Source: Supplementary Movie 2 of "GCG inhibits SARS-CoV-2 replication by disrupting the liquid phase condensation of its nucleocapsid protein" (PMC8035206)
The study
The authors mix purified SARS-CoV-2 nucleocapsid (N) protein, which binds RNA, with RNA in a dish, and also express it in cultured human cells, to examine how the protein and RNA behave together.

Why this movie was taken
It is part of the basic description of the purified mixture. There are no cells. N protein tagged with mEGFP (20 µM, made in bacteria) is mixed with a 60-nucleotide piece of viral RNA labelled with Cy5 (100 ng/µl). The assay method gives a phosphate buffer with 150 mM NaCl, pH 6.5, in a glass-bottom dish. The round bodies are what the paper calls N-RNA droplets. The colours are not stated; presumably green is N-mEGFP, red is Cy5-RNA, and yellow is both. Single panel, 15 frames. The red clock runs from 56.083 s to 125.697 s, so about 5 s apart on average; its zero point is not stated. There is no scale bar in the frames shown.

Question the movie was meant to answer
How do the position, shape and size of the bodies change over time, if at all, including when any are close together?

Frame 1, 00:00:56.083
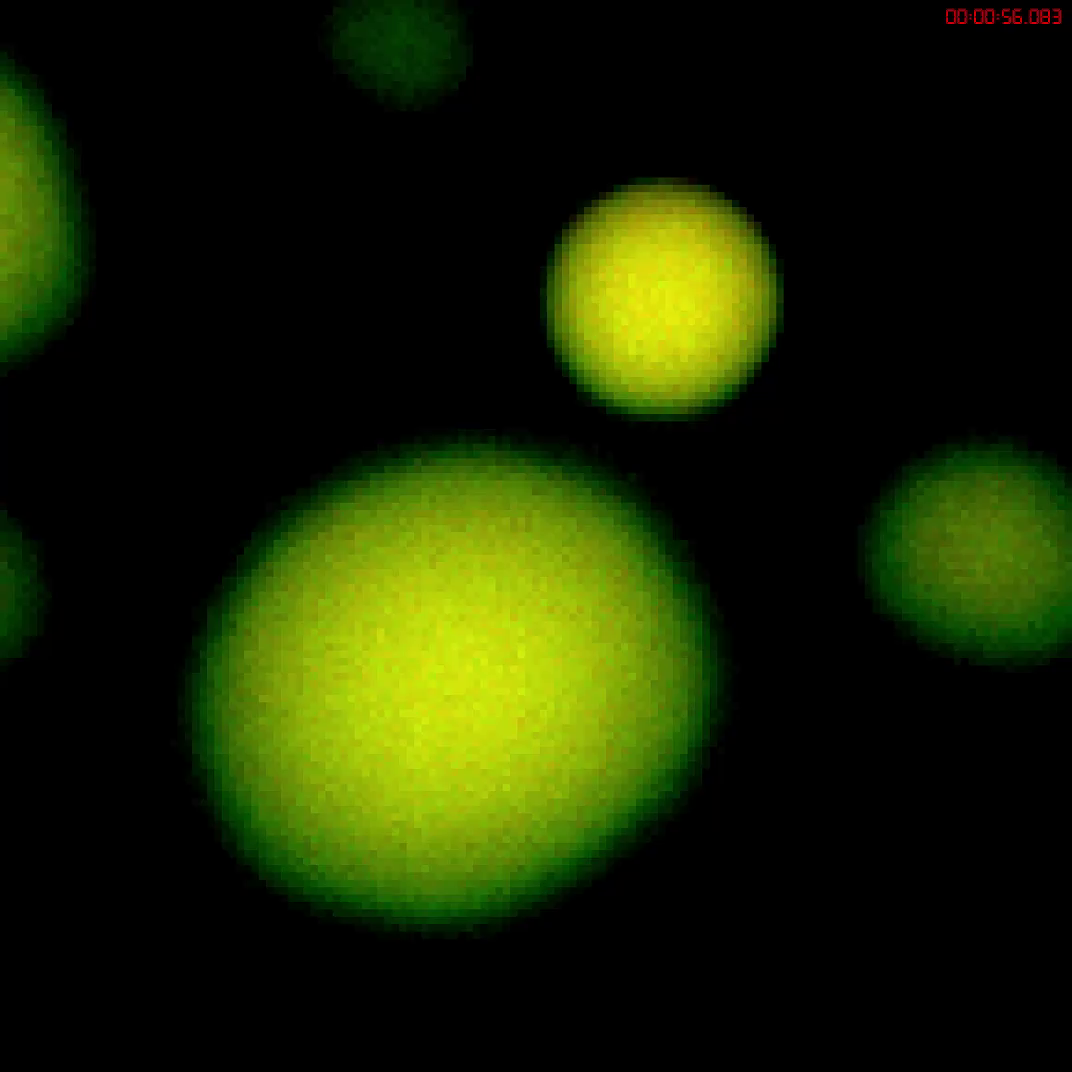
The system is a two-component mixture: N protein, which packages the viral genome, and a short viral RNA. N has two folded domains, one that binds RNA and one that dimerises, joined and flanked by flexible segments, including a positively charged serine/arginine-rich stretch (PMC7820290). From other work, many weak contacts between N dimers and the negatively charged RNA backbone can draw both into a dense phase that separates from dilute solution. The movie probes that phase's material state: liquid bodies should move, merge on contact and round up under surface tension, whereas gel-like bodies should stick and keep their shapes.

By now the mixture has already demixed. N-mEGFP and Cy5-RNA (presumed channels) are concentrated together in the bright bodies, while the solution between them is dark, so far less of either remains there at this display setting. The smaller bright droplet is nearly circular, as surface tension would make it, and shows more RNA for its N than its much larger neighbour. That neighbour is smooth but slightly oblong; it may still be relaxing after an earlier merger, or be held by the glass, and one frame cannot tell. A narrow dark gap separates the two. The dimmer, soft-edged bodies show the same N-to-RNA balance as the large body's rim, so they are probably thin drops spread on the glass. RNA probably drops below the display cut-off in such thin layers, so N-dominated rims need not be a protein shell.

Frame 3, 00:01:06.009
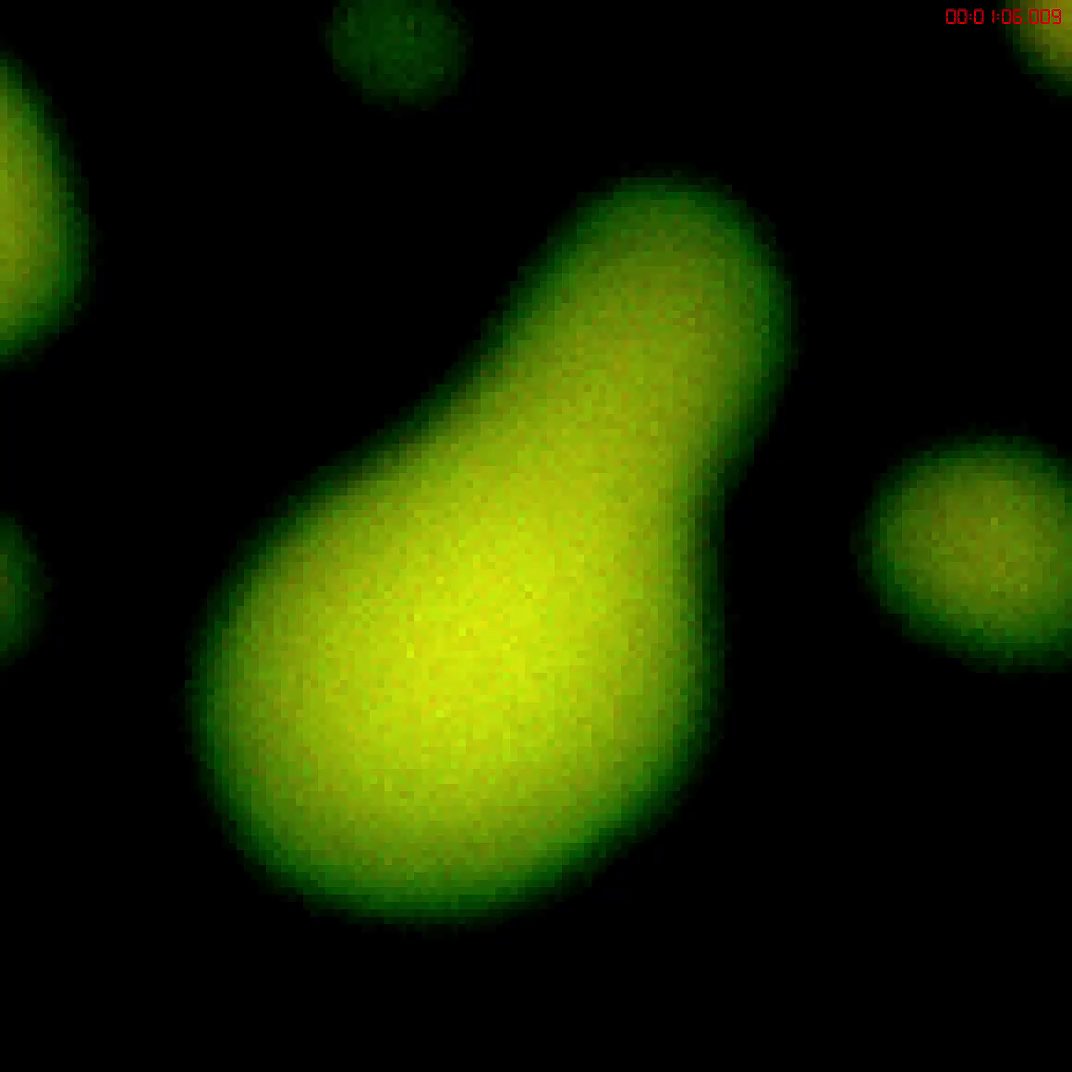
The two neighbouring N-RNA droplets have coalesced, as liquids do. By 61 s a broad neck already joins them, so contact and neck opening took under about 5 s; by 66 s the neck has widened and smoothed the pair into a pear shape. Surface tension probably drives this: the sharply concave junction draws in dense phase, while N-RNA contacts break and re-form fast enough to let it flow. Both labels run through the neck without a visible seam, so protein and RNA move together, though this does not measure how far molecules have mixed.

The small droplet's far edge stays put while the neck fills, and it turned dimmer, softer-edged and slightly wider on joining. Probably it settled onto the glass and flattened, or left the focal plane; loss of N or RNA need not be involved. The nearly stationary neighbours also suggest contact with the glass, whose drag may slow rounding. Another droplet has entered at the field's edge, probably drifting or sinking in.

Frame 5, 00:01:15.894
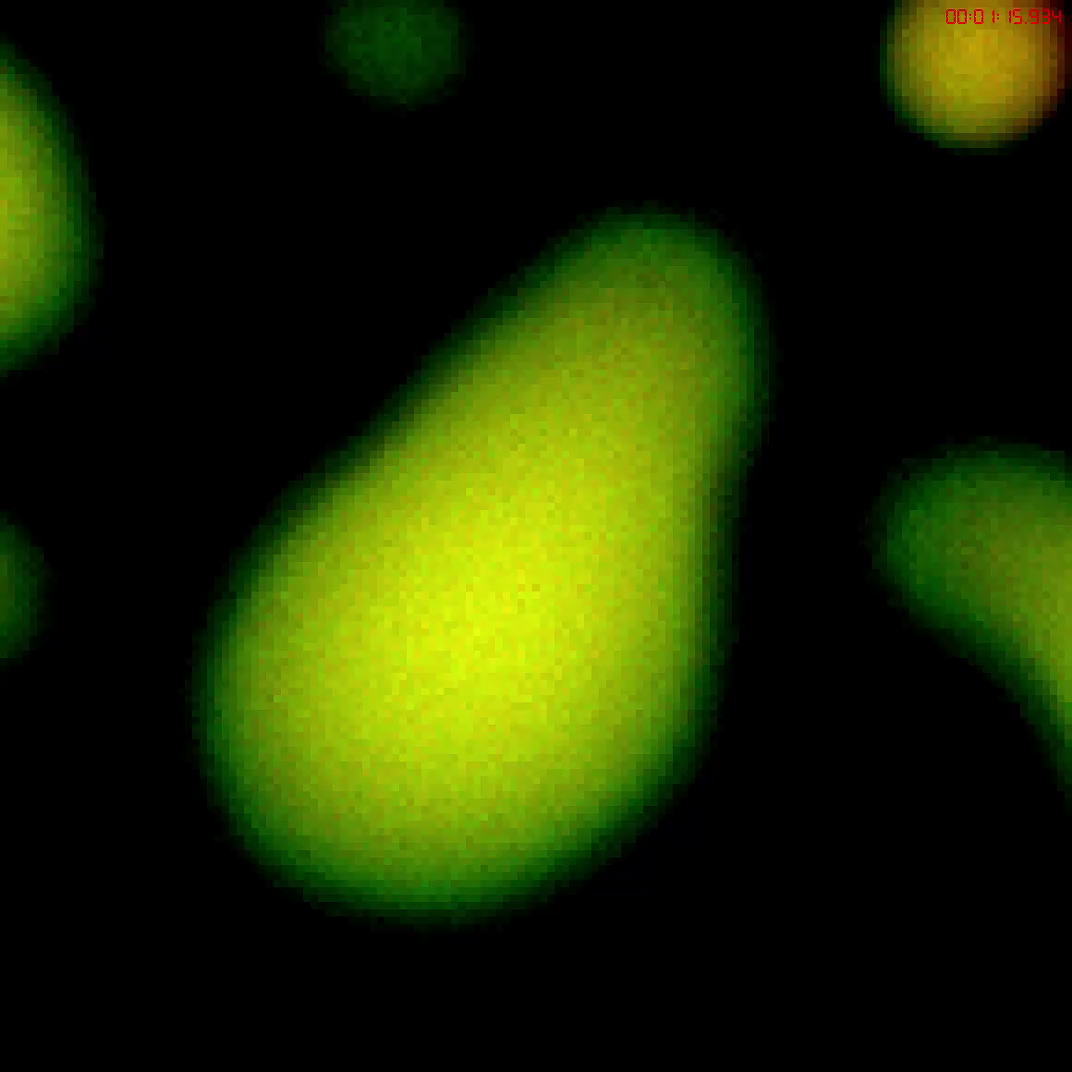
The merged N-RNA droplet is still relaxing, much more slowly than its neck opened. Over these 10 s its narrow end retracts toward the large body and the flanks lose most of their concavity, while the far side of the large body hardly moves. This is probably surface tension working against the dense phase's viscosity and drag from the glass. The deepening signal near the junction fits dense phase draining in and thickening the drop there.

The round neighbour has probably fused too, with a partner outside the field: by 71 s it is drawn out toward the edge, with a concave flank, and its free end has dimmed. That dimming repeats the first merger, so I now favour local thinning as N and RNA flow into the partner, over mere settling or defocus.

The newcomer stays round while wandering between frames, so it is probably suspended. Its RNA-dominated fringe switches sides, which suggests motion between channel exposures rather than an RNA shell.

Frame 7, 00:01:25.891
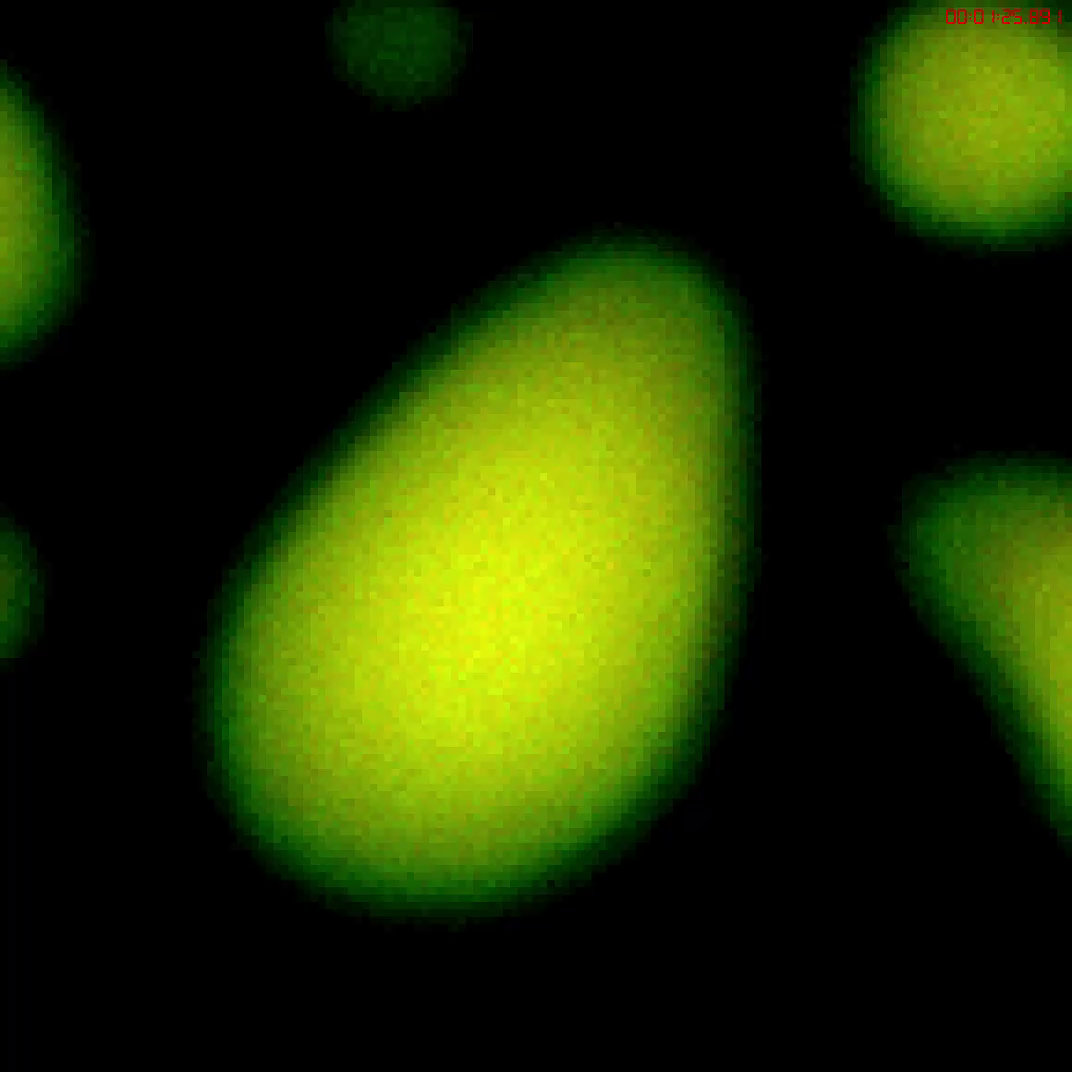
The merged N-RNA droplet keeps relaxing, and its memory of two bodies is nearly gone: by 86 s both flanks have lost their concavity, leaving an egg about 1.5 times as long as wide. The narrow end retracts while the flank beside the old neck bulges outward and the far side barely moves, so dense phase is probably flowing inward and spreading sideways. With the curvature now gentler, surface tension drives less flow. The neighbour behaves alike: its free end retreats and its concave flank straightens, supporting fusion with an unseen partner.

The newcomer probably landed on the glass. Between 76 and 81 s it shifts by about a third of its width and its N outline widens by more than a third; by 86 s it has almost stopped, wider still but dimmer and softer-edged, as a sphere wetting a surface would be. A change of focus or a small unseen addition could contribute. Its RNA skew at 76 s covered the whole disc, not only the fringe, and by 81 s its N-to-RNA balance matches the large body's. Motion explains a one-sided fringe but not this; height above the focal plane probably does. Its dimming without a visible partner means I leaned too far from settling earlier: wetting may also have dimmed the first small droplet.

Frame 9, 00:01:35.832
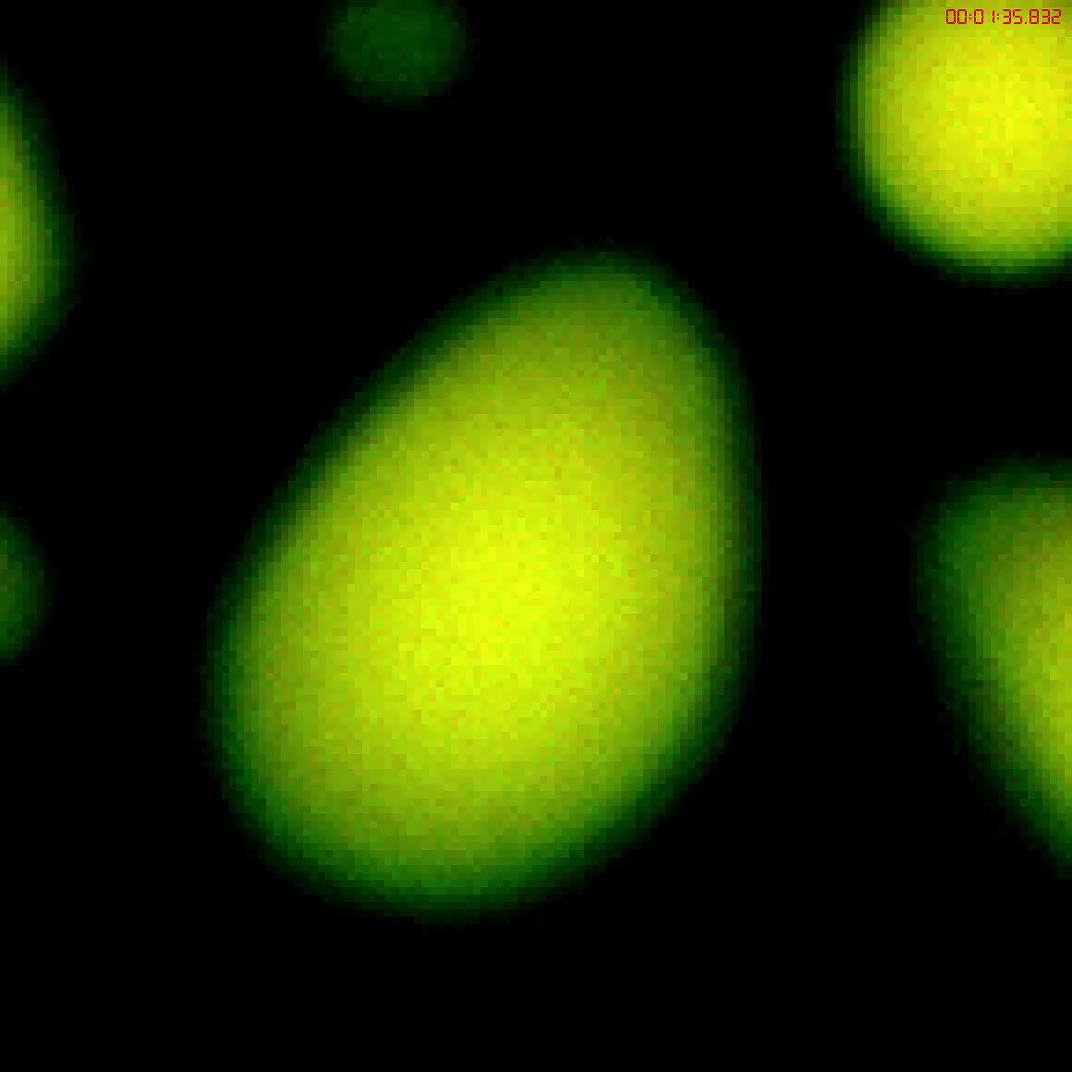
The newly settled N-RNA droplet probably takes in another droplet from outside the field or from above. At 91 s an RNA-dominated patch appears at its side by the field edge, as expected if a partner arrived between the two channel exposures. By 96 s the patch is gone, and the droplet is wider, still rounded and much brighter in both labels. The dim neighbours barely change, which argues against a field-wide focus shift. The added material merges without a seam and rounds up within about 5 s, although contact itself is not seen. Being smaller, and perhaps fed from above with less drag from the glass, this droplet could relax faster than the large one.

The large merged droplet continues its slow relaxation: its narrow end retracts a little further, the adjacent flank becomes rounder and the far side stays put. The edge neighbour likewise blunts, its flank now bulging slightly, so surface tension is still driving flow in both.

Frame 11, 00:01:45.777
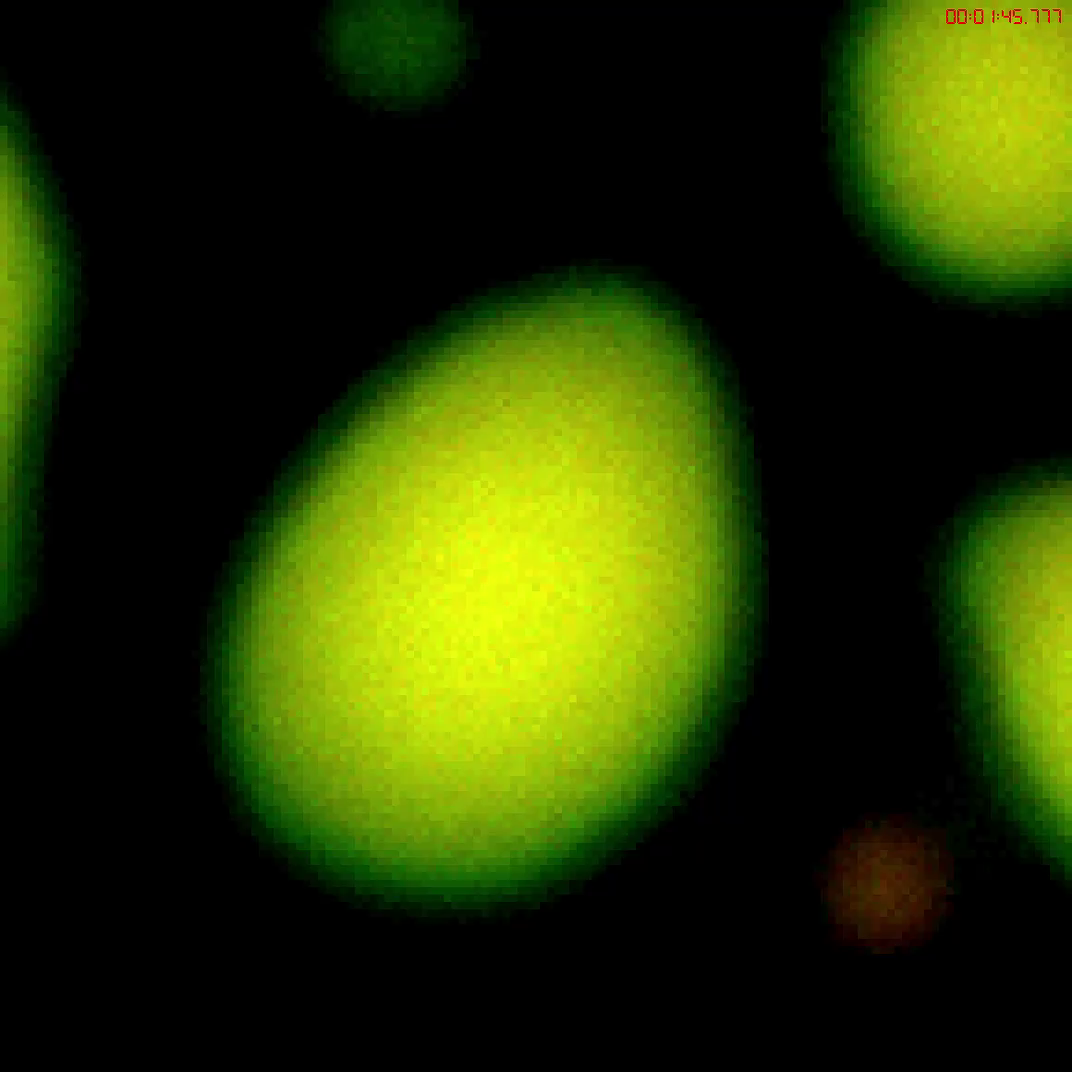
Two more N-RNA droplets, at the edge beside the large body's broad end, coalesce. They are separate at 96 s; by 101 s a faint bridge spans them, and by 106 s it is a broad neck and the smaller, dim droplet is drawn toward its partner. Even glass-held, probably thin drops therefore remain fluid enough to fuse.

A small RNA-dominated droplet appears against the opposite neighbour at 101 s, then lies clear of it at 106 s. If it is the same droplet, it probably passed above, so closeness in projection need not mean contact. Its whole disc is RNA-skewed, so motion between exposures cannot be the full explanation. Focal height differing between channels could also contribute, though a truly RNA-richer droplet is not excluded.

The recently fed droplet widens and dims, as expected if the added material spreads over the glass. The large body's narrow end keeps retracting slowly, and its long flank now bows outward.

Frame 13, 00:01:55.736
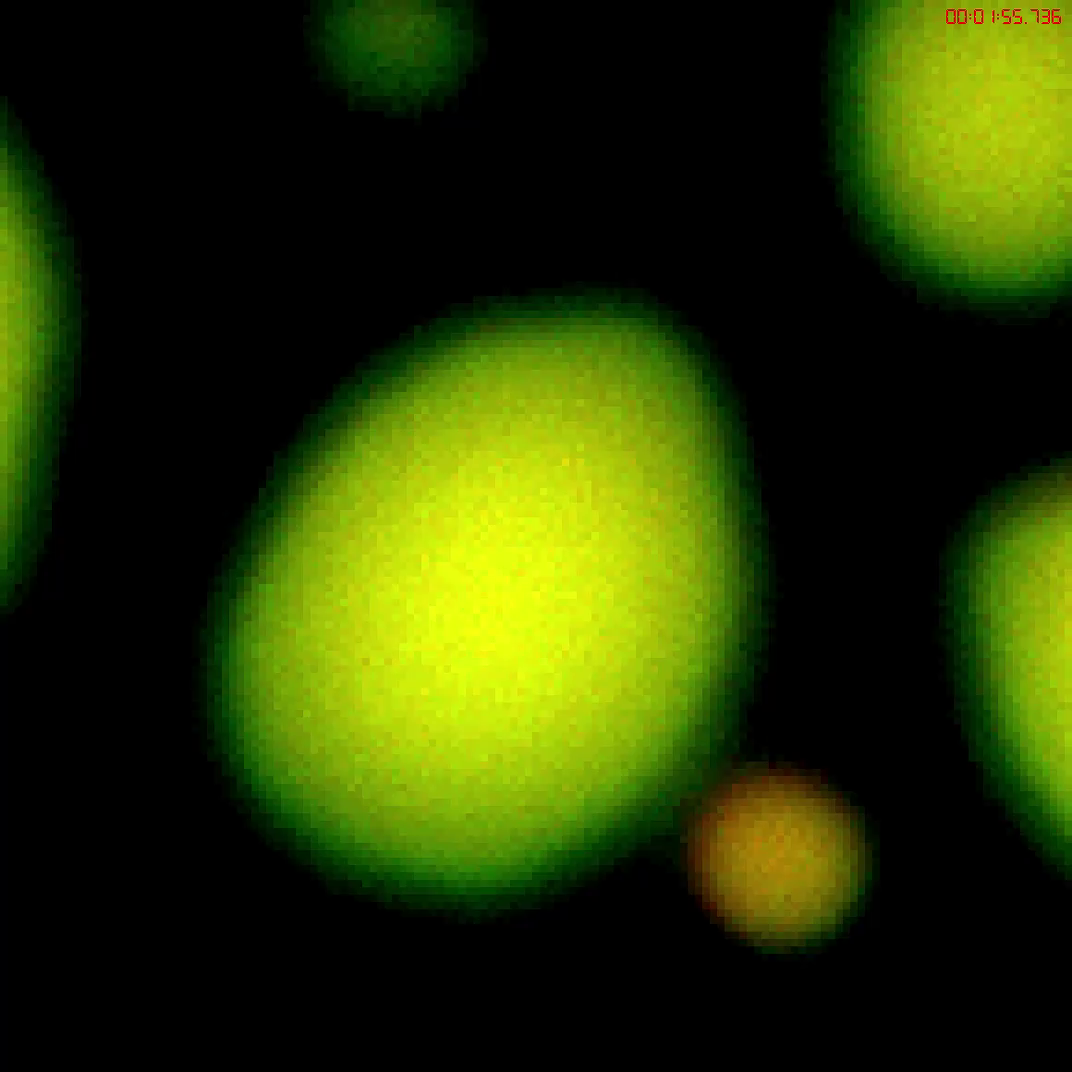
The small RNA-skewed N-RNA droplet comes up against the large body but probably has not fused with it. By 111 s it overlaps the body's edge in projection, yet by 116 s it has shifted slightly outward, still a full circle. Earlier necks were already broad within about 5 s, so the two are probably still separated by height or by a thin film of dilute solution. Faint N signal in the angle between them could be out-of-focus light or an early bridge.

The small droplet widens and brightens while losing much of its RNA skew, as expected if it sinks into focus. This favours a focal-height offset between channels over a distinct composition.

The thin, dim body at the field's edge beyond the large body's narrow end also changes: between 106 and 116 s its N signal strengthens, it widens, and a faint RNA patch appears in it. It probably thickens by taking up dense phase, though a small droplet passing above it is not excluded.

Surface tension keeps reshaping the earlier mergers. The large body's narrow end blunts further, and the edge pair loses its waist within about 10 s as its smaller end retracts, confirming coalescence.

